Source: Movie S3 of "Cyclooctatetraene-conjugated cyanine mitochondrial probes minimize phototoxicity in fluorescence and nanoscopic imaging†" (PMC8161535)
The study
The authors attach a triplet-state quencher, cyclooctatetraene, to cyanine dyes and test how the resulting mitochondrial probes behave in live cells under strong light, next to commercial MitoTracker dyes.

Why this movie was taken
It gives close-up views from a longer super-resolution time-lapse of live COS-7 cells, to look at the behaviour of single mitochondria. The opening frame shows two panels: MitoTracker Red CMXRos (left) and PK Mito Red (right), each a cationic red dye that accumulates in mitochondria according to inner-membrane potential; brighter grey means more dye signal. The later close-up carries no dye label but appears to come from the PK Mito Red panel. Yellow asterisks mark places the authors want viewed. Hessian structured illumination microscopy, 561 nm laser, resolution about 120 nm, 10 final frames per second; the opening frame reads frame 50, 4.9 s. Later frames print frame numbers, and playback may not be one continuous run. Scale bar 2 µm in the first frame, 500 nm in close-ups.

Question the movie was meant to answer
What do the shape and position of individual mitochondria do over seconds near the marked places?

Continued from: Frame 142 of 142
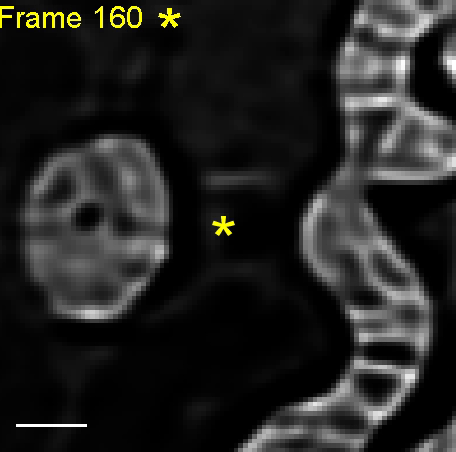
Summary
Mitochondria in these COS-7 cells are tubules and ovals that took up cationic dye by their respiration-driven potential, outlining cristae; the staining does not prove that the potential persists. They are soft bodies that can be pulled out locally, probably by the cytoskeleton or ER, against resistance from membrane tension and neighbouring tubule. The opening frames magnify one moment at 4.9 s, so the biology runs from about 5 to 15.9 s (printed frames 50 to 160).

First, a crista-poor bead in the winding mitochondrion was drawn into a cone, extending fastest until about 7 s, stalling, then creeping to its furthest point near 10.8 s. The nearby oval had lengthened from about 1.3 to 1.45 µm when, from about 9.1 s, it put out its own protrusion, reaching about 1.75 µm by 10 s while narrowing. Its rear then sprang forward, and the pull continued unevenly until the tip snapped back after 13.7 s. The cone partly slipped from about 11.2 s and retreated again after 14.8 s. By 15.9 s the oval was rounded and the bead was a smooth bulge. Cristae rearranged throughout.

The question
Near each asterisk, a mitochondrion extends a pointed protrusion over seconds and then retracts it. The bead's cone sharpens in printed frames 50 to 73, eases slightly, peaks at 108 to 112, then withdraws in stages (113 to 122, after 149). The oval's protrusion grows from about frame 92, peaks at 137 to 138 and recoils by 140 and beyond. Displacements are mostly local, a few tenths of a micrometre, though the oval's rear also advances. Neither fusion nor division occurs.

The movie answers the shape and position question clearly for these two sites. It answers the cause only partly, because motors, microtubules and ER are unlabelled. It cannot compare dyes, since the close-up follows only one cell; in the companion full-field recording, the CMXRos cell's tubules swell and bead by about 16 to 18 s under the same light, while these tubules do not.

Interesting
1. Both protrusions stretch, hold and then retract, the oval's faster (1.5 µm/s or more) than it grew (about 0.4 µm/s at most). Probable ER strands lie near both, and thin threads briefly bridge the oval's rear and tip during its two jumps, although fast motion could draw such threads. In other COS-7 cells, kinesin-pulled mitochondrial tubules also often withdraw [PMC10998583]; growing or shrinking microtubule ends can pull membrane without motors [PMC7090928]. I am fairly confident of tension and release, but not of the puller. Image microtubules and ER alongside, and repeat after brief nocodazole treatment or kinesin-1 knockdown.

2. The bead does not return to its original form: its brighter neck merges into the bend and folds appear inside it. In the companion recording the constriction does not re-form, and rungs cross this stretch by about 40 to 50 s. A pull may draw membrane and cristae into a crista-poor segment, helping to smooth a constriction. Confidence is moderate, since tilt could mimic this and other pulls may follow. Three-dimensional imaging with DNA and Drp1 markers would test it.

3. The oval's central black pocket survives stretching and recoil while nearby cristae reorganise. Its blackness is not decisive, because matrix gaps in the winding tubule can look as black. In the companion recording several pockets at 0 s give way to this one within about 2 s, and it becomes indistinct after about 40 s, which leans toward a crista-free matrix space, perhaps around a nucleoid [PMC6712041]; a hole or trapped cytosol remains possible. Matrix-targeted and cytosolic fluorescent proteins with a DNA dye, or correlative electron tomography, would decide.

